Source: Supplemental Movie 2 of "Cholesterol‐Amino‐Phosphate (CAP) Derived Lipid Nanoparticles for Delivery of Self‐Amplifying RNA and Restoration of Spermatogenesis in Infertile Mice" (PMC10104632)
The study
The authors make cholesterol-amino-phosphate lipid nanoparticles and inject them, carrying self-amplifying RNA for the meiotic recombinase Dmc1, into the seminiferous tubules of Dmc1-/- mice (8-10 weeks old). Untreated, these mice have germ cells arrested in early prophase I and no spermatozoa in testis or epididymis.

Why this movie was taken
To examine live material from the epididymis after treatment. The cauda epididymis was minced in Human Tubal Fluid medium, incubated about 20 min at 37 °C, and the tissue removed to leave a suspension. The movie appears to be unstained transmitted-light imaging (grey, single panel, no fluorescent marker). The text cites Movies 1 and 2 together; the sample is most likely from a treated mouse, but neither caption nor frames say so. Other tissue was collected on day 10; the day for this movie is not stated. A blue arrow was added by the authors; its target is not explained. Scale bar 1000 µm. Frame interval and duration are not given.

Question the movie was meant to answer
What is present in the suspension, does anything move by itself rather than drift, and if so along what kind of path?

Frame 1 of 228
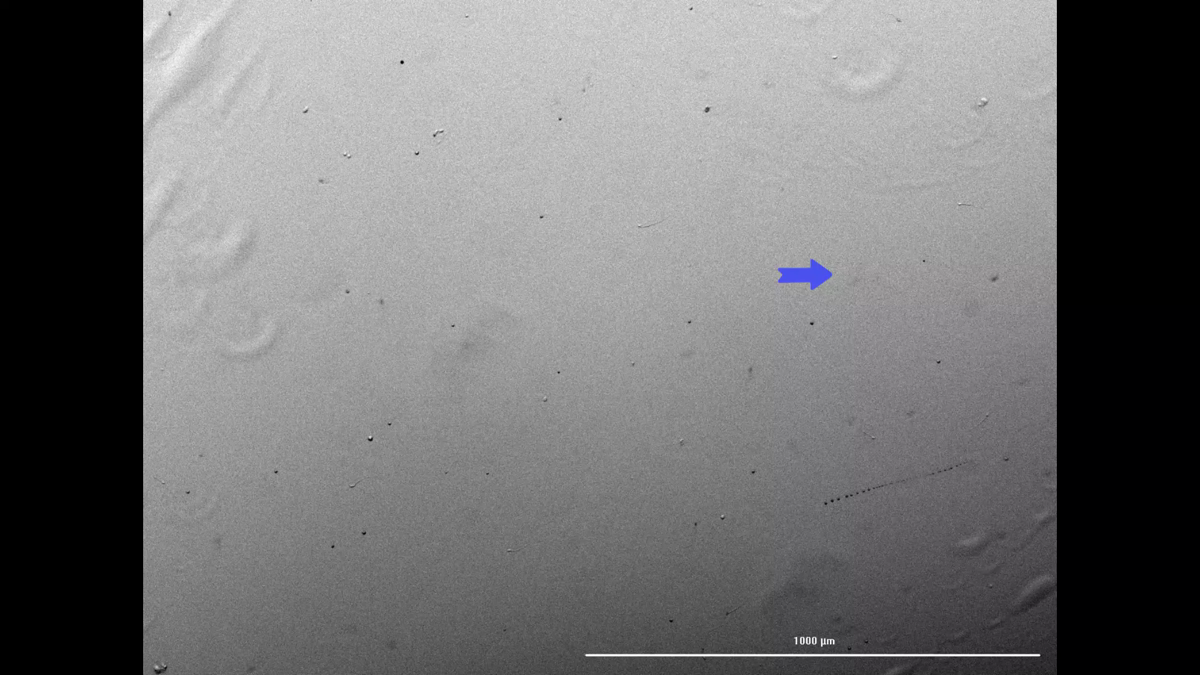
The suspension is what drained out of a minced cauda epididymis, the duct where mouse sperm are normally stored after acquiring the capacity to swim. A mature sperm has a hooked head of about 8 µm and a flagellum that brings its length to roughly 120 µm. Dynein motors slide the axoneme's microtubules to bend that flagellum, using ATP from midpiece mitochondria and from glycolysis along the tail, and warm, bicarbonate-containing medium supports beating. Without Dmc1, meiotic double-strand breaks are not repaired by recombination, germ cells arrest in prophase I, and no sperm should reach this duct. Any sperm here would therefore mean that some germ cells had completed meiosis and spermiogenesis, if the donor was indeed a treated knockout.

At this moment the sample is sparse, far from the dense crowd a fertile cauda usually releases. Most bodies are compact and rounded, around 10 µm or less, and could be shed germ cells, epithelial or blood cells, or debris. A few carry a thin filament on a small head, the clearest showing some 50 µm of tail, which fits sperm whose finest distal part is unresolved. The arrow marks no distinct cell yet, and a single frame cannot tell swimming from drift.

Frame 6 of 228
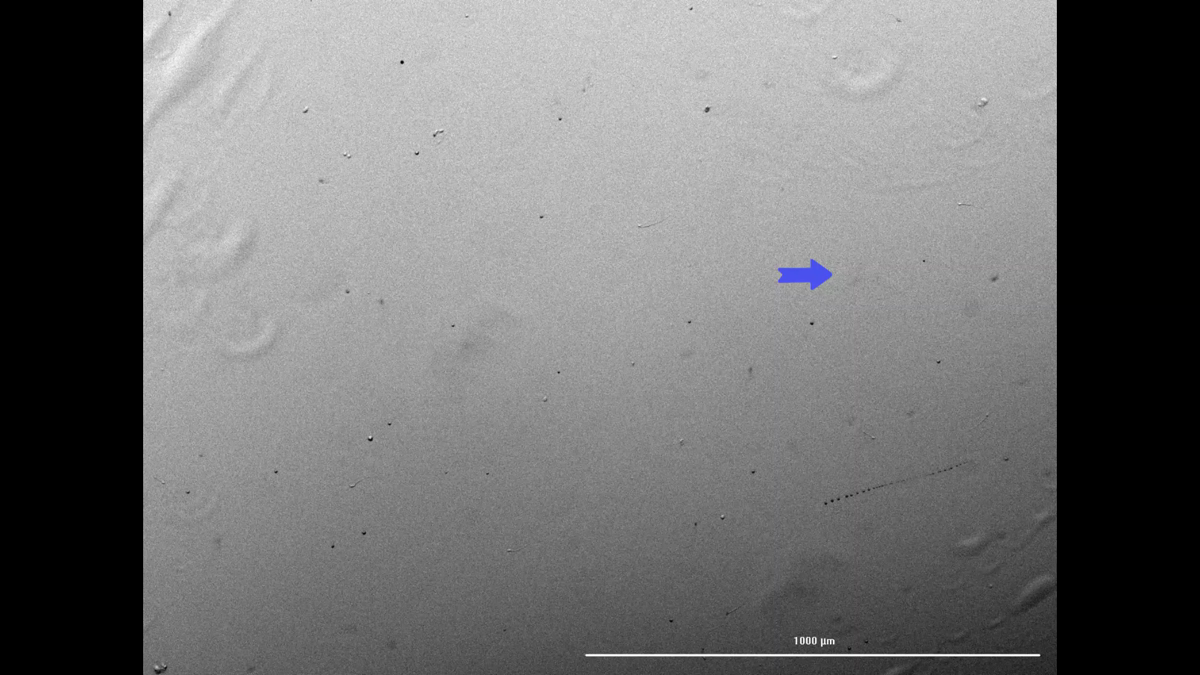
The suspension did not visibly change over these five frames: the rounded bodies, the filament-bearing, sperm-like cells and even the image grain stay the same. This is almost certainly one image held on screen, so it reports neither still fluid nor still cells, and drift cannot yet be told from rest.

The sperm-like cells therefore cannot be classed as motile or immotile here. A dead sperm, or a live one stuck to the glass, would look the same in a single view, although a tethered live sperm would normally wag its tail from one view to the next. In other work, free mouse sperm move forward at some tens to about a hundred µm per second, so a swimmer should shift visibly once the view is renewed. The faint shape just ahead of the arrow is unchanged for the same reason, and its identity remains open.

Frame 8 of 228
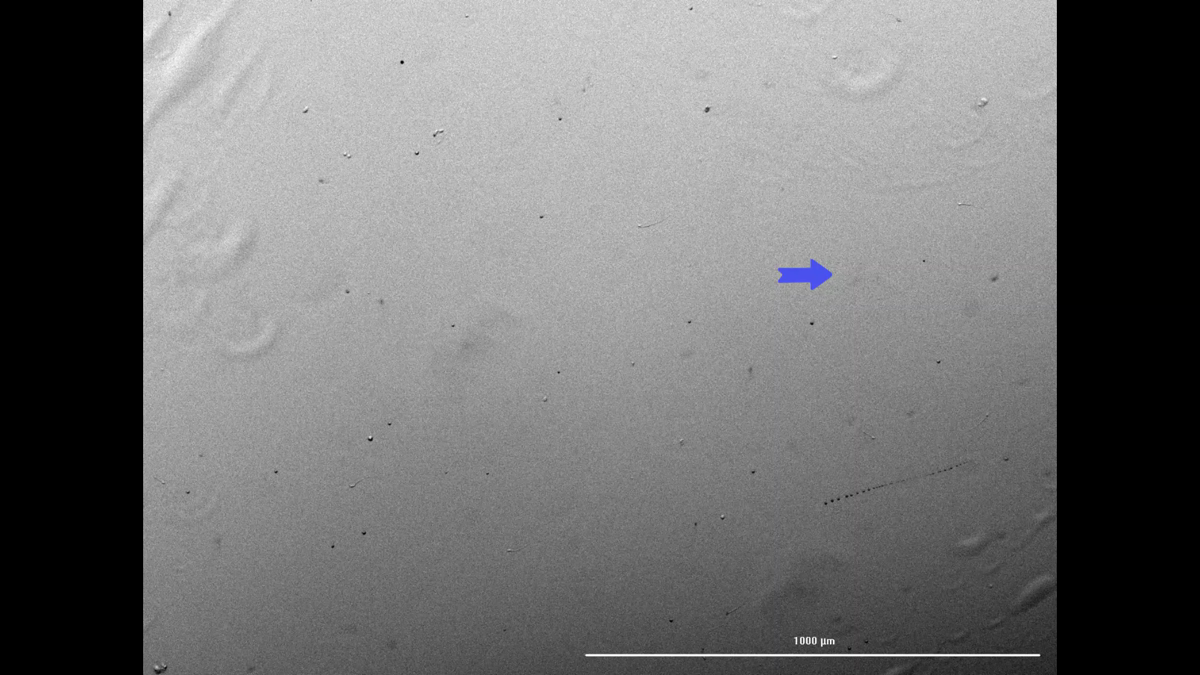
The suspension is still shown in the same held view, so these frames add no evidence on movement. The rounded bodies keep their spacing, the clearest sperm-like cell keeps the same shallow tail curve, and the faint shape ahead of the arrow is unchanged, but nothing in the field could have moved in a repeated image.

A beating flagellum passes bends from the midpiece toward the tip as dynein activity alternates between the two sides of the axoneme. In other work, mouse sperm do this several times a second, so a live tethered sperm should show a different curve when the view is renewed, whereas a cell that is dead, short of ATP or not fully matured should keep the same one. That comparison across separate views, not this interval, can decide whether the attached sperm are beating.

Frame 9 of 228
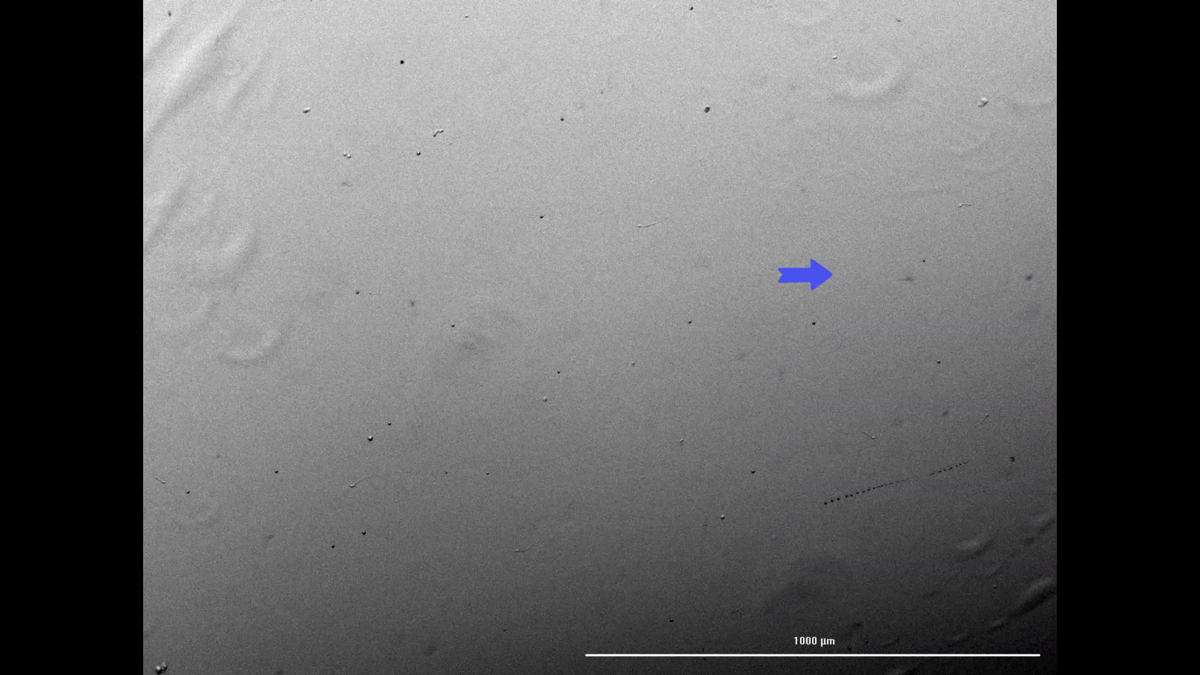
Fluid in the suspension is now flowing, carrying loose bodies in one shared direction. Several blurred bodies, probably suspended away from the focal plane, shift about 45-145 µm the way the arrow points, while many sharply focused cells stay put or move only a few micrometres. Faster flow away from a surface could explain this, with settled or stuck cells in slow fluid near the glass. The faint shape ahead of the arrow also advances, by roughly 115 µm, but this lies within the range of the passive bodies, so self-propulsion is not shown.

The clearest sperm-like cells keep both head and resolved tail in place, so neither the flow nor any beating visibly bends them. One attached cell tilts its head end by about 3 µm while its proximal tail stays where it was, which the passing flow probably caused. Live tethered flagella would be expected to sweep more widely than this.

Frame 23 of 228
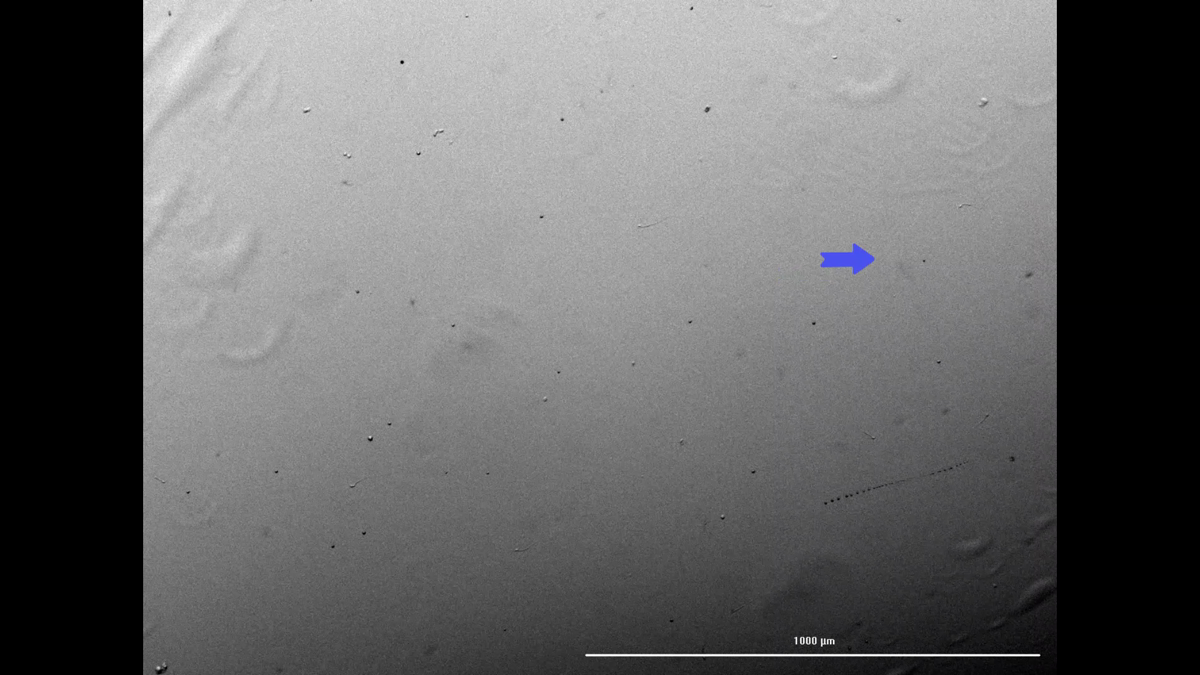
The shared flow has largely died down, and the faint shape ahead of the arrow no longer travels with it. Only one new view appears, between frames 14 and 16, with held images on either side. In that step most of the blurred bodies I can match shift by only a few micrometres, while the shape moves by roughly 30 µm, mainly sideways to the earlier flow, tilts from horizontal to oblique and fades. A sperm turning or swimming out of focus could do this, since an asymmetric flagellar beat steers the head. A passive body tumbling in residual flow could too, so self-propulsion remains likely but unproven.

The clearest attached sperm keep head and tail in the same place, with only the faint distal tail gaining or losing visibility within the image noise. A live tethered flagellum would normally take up a different bend from one view to the next, so these cells are more likely immotile, although one step cannot settle it.

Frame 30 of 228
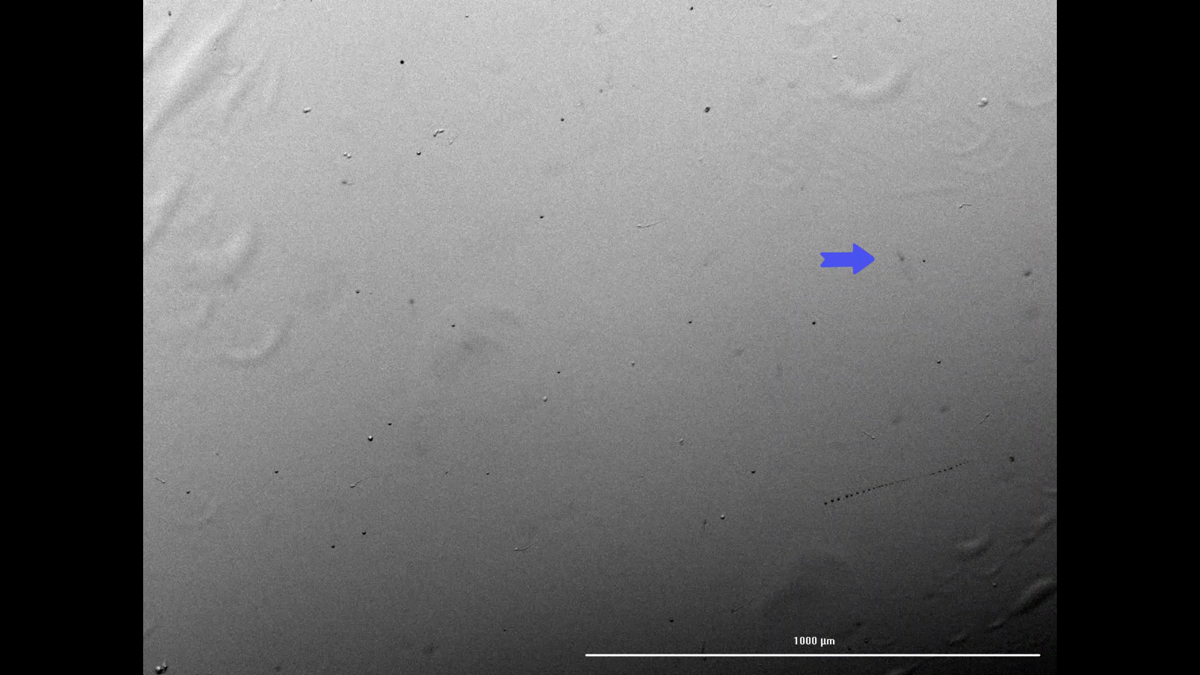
The faint body ahead of the arrow now looks more like a sperm, and little surrounding flow accounts for its change. It regains contrast as a compact darker end with a thin oblique extension, probably head and tail, and the darker end lies some 10-20 µm from the earlier smudge. Nearby blurred bodies shift only about 5 µm, slightly backward against the earlier flow. A beating flagellum that rolls or steers the cell toward the focal plane would fit, but a passive cell tumbling could also regain contrast, and no sustained path is visible yet.

An unmarked blurred body near the upper field boundary moves about 30 µm almost directly opposite to this slight drift, which would be hard for flow alone to explain, though one step shows no path. The attached sperm keep the same tail curves. All this occurs in a single step, after which the image appears held, so beat frequency and swimming speed cannot be measured.

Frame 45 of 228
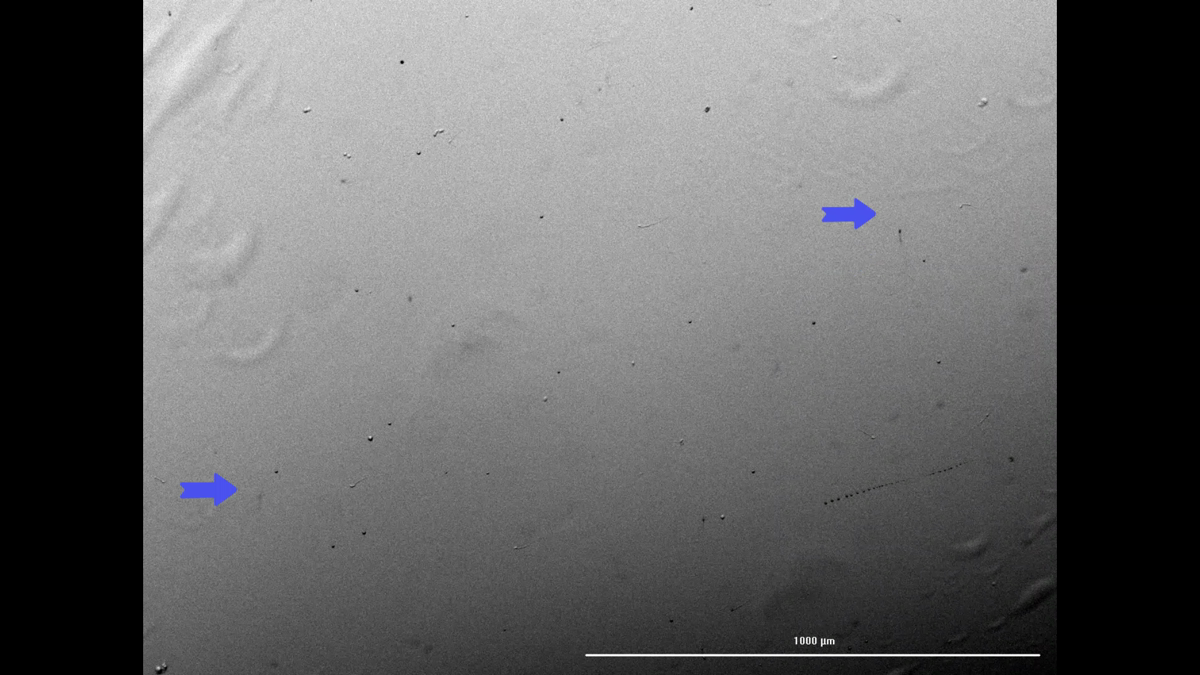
The arrow-marked sperm is now advancing head first, the best evidence so far that a cell here swims by its own flagellum. In two successive steps its compact head moves about 20 and then 40 µm in nearly the same direction, across the earlier flow, while the blurred bodies around it drift only about 10 µm and attached cells stay put. Its head and about 30 µm of trailing tail come into focus, so it has probably risen or sunk into the focal plane as it travelled. Flow alone would have to single out this cell, so passive tumbling, left open earlier, is now unlikely. The thrust probably comes from dynein-driven waves passing down the tail, although no wave is resolved here, and the held images still prevent a speed estimate.

The unmarked blurred body near the upper boundary travels another 30 µm or so against the slight drift, changing from compact to elongated, and may be a second swimmer. The authors now mark another, very faint body near the opposite edge, whose identity and motility are not yet clear. Attached sperm keep their tail curves, so they show no beating.

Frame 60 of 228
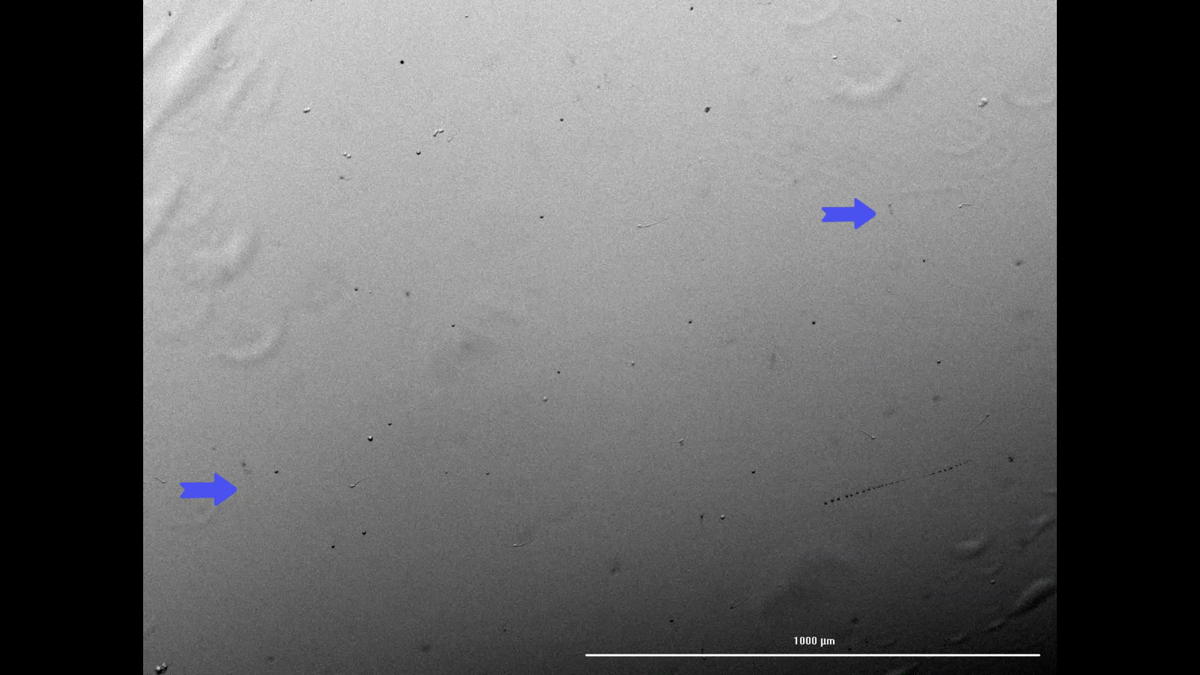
The arrow-marked sperm keeps progressing along a nearly straight, slightly sideways-wavering path, as expected when a flagellum delivers steady thrust. In three successive steps its head advances about 20, 20 and 30 µm, roughly 60 µm overall, always leading, while attached cells stay fixed. Blurred neighbours drift about 15-20 µm in a similar direction, so flow may add some displacement but does not readily account for all of it. The tail lies to one side of the path, then the other, then back, which fits alternating dynein-driven bends that yaw the cell, though the sampling is too coarse to give a beat frequency. The sperm loses contrast at the end, probably by leaving the focal plane or rolling.

The unmarked blurred body covers about 70 µm with its main motion opposite to the drift. Neighbouring bodies drift the other way, so it is very probably propelling itself, although it stays out of focus and no tail is resolved. The second marked body moves about 75 µm and becomes more distinct; it is probably another swimmer, but faster flow at its depth remains possible. Attached sperm show no change of tail curve.

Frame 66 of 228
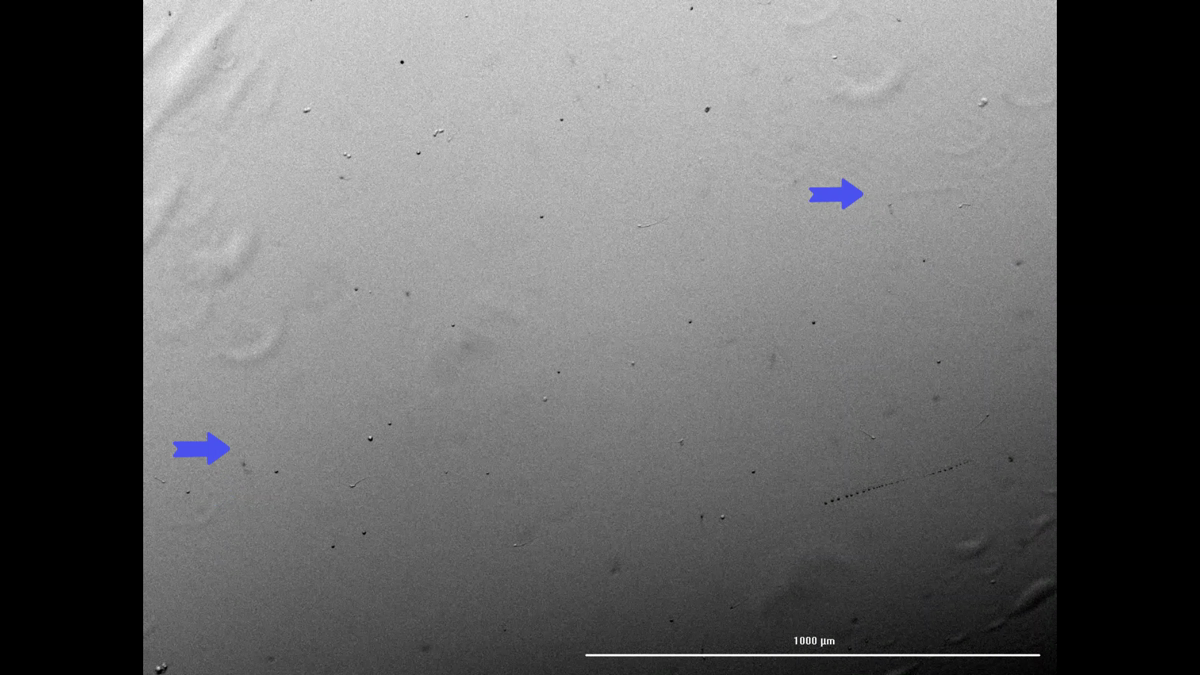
Neither marked cell visibly moves over this interval. The first swimmer keeps the same head position, tilt and faint trailing tail, and the second marked body keeps its blurred compact end and the faint material beside it. Even the out-of-focus bodies that drifted between earlier views have not shifted. A swimming cell, passive drift and residual flow would hardly all stop together, so this is almost certainly another held image rather than a pause in swimming.

Only the authors' arrows were repositioned, so their displacement is no measure of sperm travel. A compact round body now visible near the second marked cell was previously hidden beneath its arrow and has not newly arrived. The interval therefore adds no evidence on beating, speed or path: the first cell remains a probable swimmer from its earlier head-first progress, and the second is still unresolved between self-propulsion and flow.

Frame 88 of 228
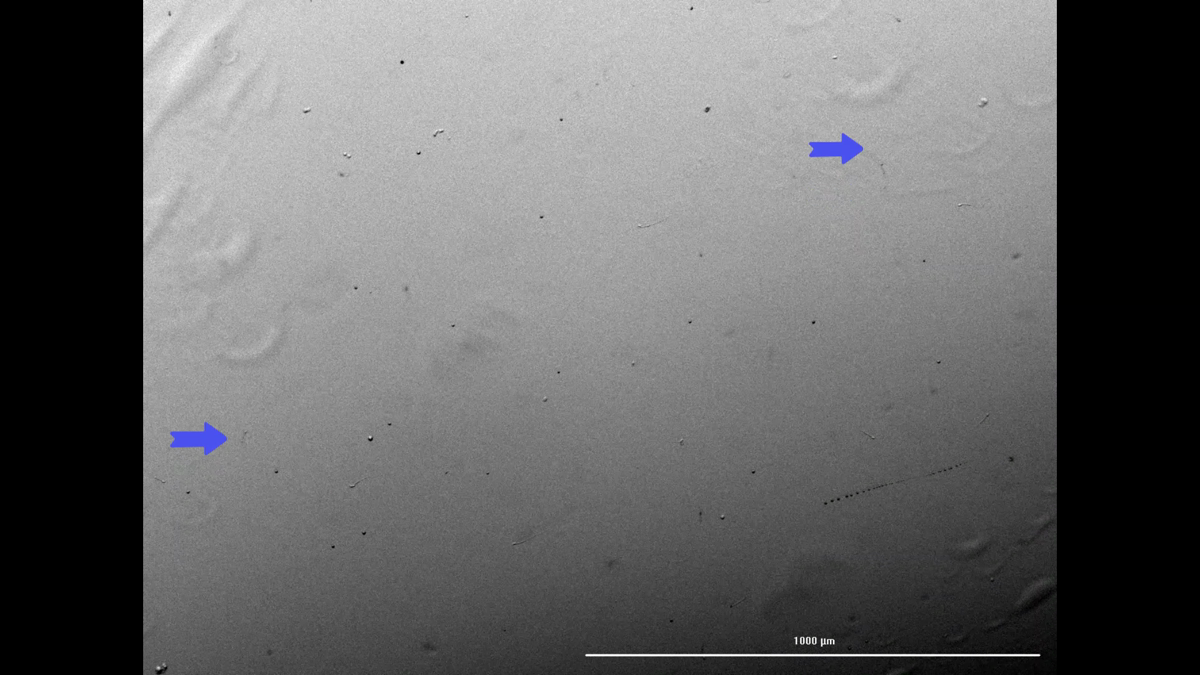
The first marked sperm is swimming forward again, probably driven by dynein-powered bending of its flagellum. In three separated steps of roughly 40, 30 and 25 µm, its head advances about 95 µm along a nearly straight path, with the tail always trailing. The tail leans to one side, then the other, then partly back, so the cell axis yaws while the net heading is kept. This fits bends alternating from side to side, although no complete wave is resolved.

The second marked body moves about 65 µm in a similar direction and now shows a small curved outline. Out-of-focus bodies drift the same way but only about 10-20 µm, so flow explains part of the travel at most. Self-propulsion is now more likely for this body, though its head and tail remain unclear and faster flow at its depth is possible. The unmarked body that moves against the drift covers a further 50 µm or so.

One attached sperm returns its tilted head end by about 4-5 µm while its proximal tail stays put; the other attached tails keep their curves. Held images between steps still rule out reading speed or pauses.

